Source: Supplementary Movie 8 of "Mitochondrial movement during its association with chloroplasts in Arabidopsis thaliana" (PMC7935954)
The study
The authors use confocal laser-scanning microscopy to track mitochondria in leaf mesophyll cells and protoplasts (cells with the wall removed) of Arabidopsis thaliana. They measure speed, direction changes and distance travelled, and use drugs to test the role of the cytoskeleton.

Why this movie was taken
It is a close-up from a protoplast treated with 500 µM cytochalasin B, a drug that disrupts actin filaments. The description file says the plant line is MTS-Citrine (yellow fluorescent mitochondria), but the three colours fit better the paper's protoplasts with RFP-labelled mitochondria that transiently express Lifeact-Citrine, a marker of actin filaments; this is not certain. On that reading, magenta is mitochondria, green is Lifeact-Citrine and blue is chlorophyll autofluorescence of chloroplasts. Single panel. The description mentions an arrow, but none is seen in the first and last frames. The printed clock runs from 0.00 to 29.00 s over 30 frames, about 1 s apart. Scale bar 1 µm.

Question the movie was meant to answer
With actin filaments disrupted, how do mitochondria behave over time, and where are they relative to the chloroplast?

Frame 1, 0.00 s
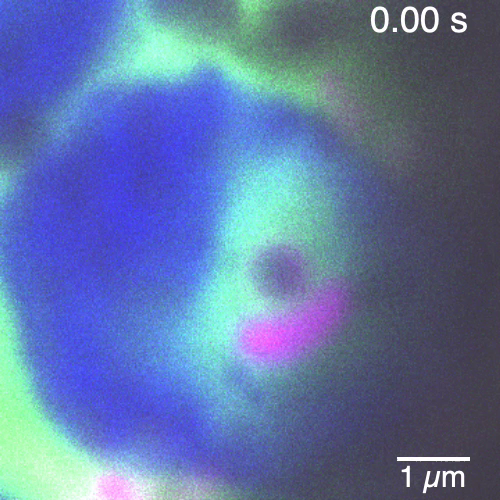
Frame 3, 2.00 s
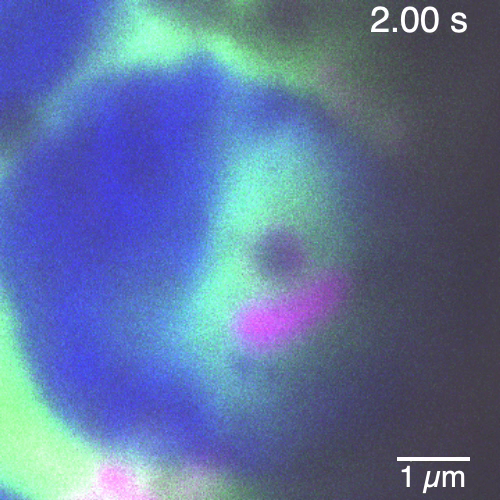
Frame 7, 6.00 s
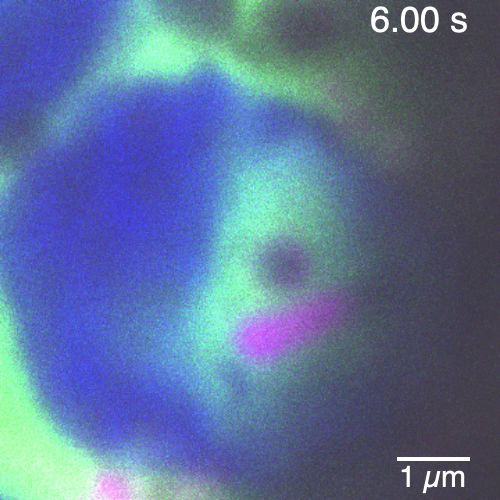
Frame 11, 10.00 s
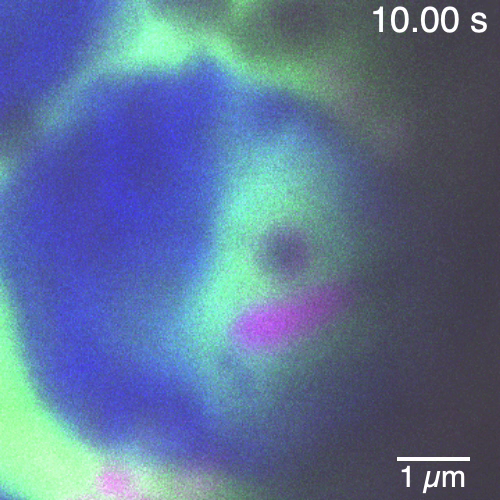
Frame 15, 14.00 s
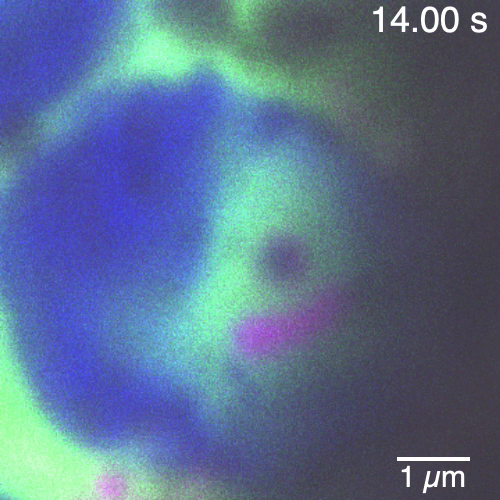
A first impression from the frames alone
The chloroplast may form a cup enclosing the mitochondrion and round body, not just lie beside them. Seen: weak chlorophyll signal overlaps the cytosolic marker in the pocket, and a faint chlorophyll rim seems to continue around the pocket's far side, so the outline resembles a nearly complete disc with the two organelles inside. Over the movie the pocket loses part of its chlorophyll component and the cytosolic marker dominates more. Established: chloroplast pockets and cavities containing cytoplasm, sometimes with organelles, have been described in plants, and enclosed mitochondria could favour recapture of photorespired CO2. Inference: the rod's persistence beside the chloroplast could come from a physical cage, which would need neither a tether nor an actin effect. Out-of-focus chlorophyll above or below an ordinary curved chloroplast could look the same.

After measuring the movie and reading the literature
Mitochondrion sits in an open chloroplast hollow
In one drug-treated plant cell, a mitochondrion and a round body sit in a cytoplasm-filled hollow against a chloroplast, but one side of the hollow shows no detectable chloroplast wall, so the movie suggests an open dish or groove and does not show a cage.

The tests that would decide this, a z-stack and an envelope marker, cannot be run, and the one test of a far wall came out against it. In Movie 8 (1 pocket in 1 chloroplast) chlorophyll on the far side rises by only 2-7 levels at the start and almost none at the end. A cage is not shown.

What is seen is narrower. After removing mitochondrial signal from blue, chlorophyll drops sharply at the main body and continues as a low shoulder for about 1.5-2 um. The round body cuts deeply into the green marker (0.41-0.46 of expected) but hardly into chlorophyll (0.89-0.97), so most of that chlorophyll is above or below it. Arms run above and below (rises of 61 and 19 levels). Pocket chlorophyll fades to 0.56, but so do the arms (0.57, 0.64), against 0.77 in the left body: tilt, focus or bleaching is likelier than a pocket opening.

Best explanation, about 65%: an oblique section through a dished or grooved face. In cytochalasin-treated Movie 5, 2 of 2 face-on chloroplasts have dim centres (core/rim 0.51-0.61) and edge-on ones look like crescents. Movie 7 appears to show one of the same chloroplasts close up, so it is not a further case. Movie 12 adds one wedge with a mitochondrion. Against it: the Movie 8 chloroplast itself is not flagged by core/rim (1.10), a test that misses off-centre hollows; central dishes were absent in 1 of 1 chloroplast in Movie 10 and 15 of 15 measured in leaf Movie 11. The main rival is an ordinary tilted chloroplast (27%).

One of the two dishes in Movie 5 is empty of mitochondria, so a hollow does not imply an occupant. Both bodies in Movie 8 moved about 0.3 um at most relative to the chloroplast, which fits trapping, a tether, thin cytoplasm or slow motion. Fig. 4a hints that dishes go with cytochalasin, but it shows one cell per treatment and Fig. 5b has a framed area in DMSO. Cause and role are untested, as is CO2 recapture.

The paper shows these shapes in Figs. 4 and 5 but describes mitochondria on the surface and suggests a tether. Nearest opened work describes chloroplast protrusions near mitochondria; three-dimensional chloroplast pockets are cited in another but that study was not opened. This is a probable shallow case of a known kind. Its use is as a caution: overlap scored as association may partly reflect chloroplast shape.

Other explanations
1. Ordinary flat or domed chloroplast with a tilted, out-of-focus edge and cytoplasm over it. For: right side tapers with no rim, whole right half fades together; core/rim 1.10. Against: two arms, sharp step. About 27%.

2. Closed cup or cage (the reader's strong version). For: near-circular outline, arms on two sides, bodies stay. Against: far-wall rise 2-7 levels at the start, about zero at the end. A wall thinner than the blur is not excluded. About 5%.

3. Gap between two chloroplasts. For: straight step; Fig. 5b 500 uM has green between two dark bodies. Against: arms look continuous with the body in B-R. About 3%.

Cause of the chlorophyll loss: tilt, focus or uneven bleaching rather than the pocket opening, since both arms fade with the floor. Not resolved.

Cause of the hollow: drug, protoplasting, focal depth or normal shape. Fig. 4a shows dim centres in the cytochalasin cell and none obvious in the DMSO or oryzalin cells, suggesting a drug link; but this is one cell per treatment, and Fig. 5b shows a framed green area in DMSO too. Untested.

Why the mitochondrion stays: tether, shallow trap, thin cytoplasm, or slow movement over 29 s. Not separable here.

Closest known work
Nearest opened: PMC4628086, chloroplast protrusions in alpine Ranunculus, often near mitochondria and peroxisomes and linked to photorespiration. Same: chloroplast shape and organelle proximity. Differs: protrusions, not hollows; fixed leaves; no mitochondrial motion.

PMC11059269 (opened): rice salinity paper whose reference list cites Yamane et al. 2018, 'Three-dimensional ultrastructure of chloroplast pockets formed under salinity stress'. Same: chloroplast pockets. The 2018 paper was not opened, so pocket contents were not checked.

PMC9802074 (opened by keyword): 3D electron microscopy of Arabidopsis mesophyll, organelle proximity. Same species and cell type; no pocket passage returned.

PMC11698768 (abstract only): Chlamydomonas chloroplasts with clefts and holes. PMC5387037 (abstract only): CO2 model for chloroplast-mitochondrion arrangements.

Left as new: only a live, single-plane case in Arabidopsis protoplasts with a mitochondrion and round body staying in the hollow for 29 s, and the untested idea that shape helps retention.

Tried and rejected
Raw blue as chlorophyll: rejected, it contains mitochondrial signal. Citrine leak: unlikely. Lateral blur alone: unlikely, shoulder of 1.5-2 um against roughly 0.5 um for the upper edge. Pocket-specific chlorophyll loss: rejected, arms fade too. Late drift as main cause of the loss: rejected, much precedes it. Movie 7 as an independent repeat: rejected, it matches a chloroplast in Movie 5 and Fig. 4b. Core/rim as a general test: works for central dishes (0.48-0.61) but misses the Movie 8 pocket and Movie 12 wedge (1.06-1.11), so its negatives in Movies 10 and 11 exclude only central dishes. In Movie 5 the edge-on segmentations (1.2-1.4) merge or cut chloroplasts and were not counted. The p5/p90 measure in a check was not used; arrows and tracks affect it. Z-stack: cannot be run.

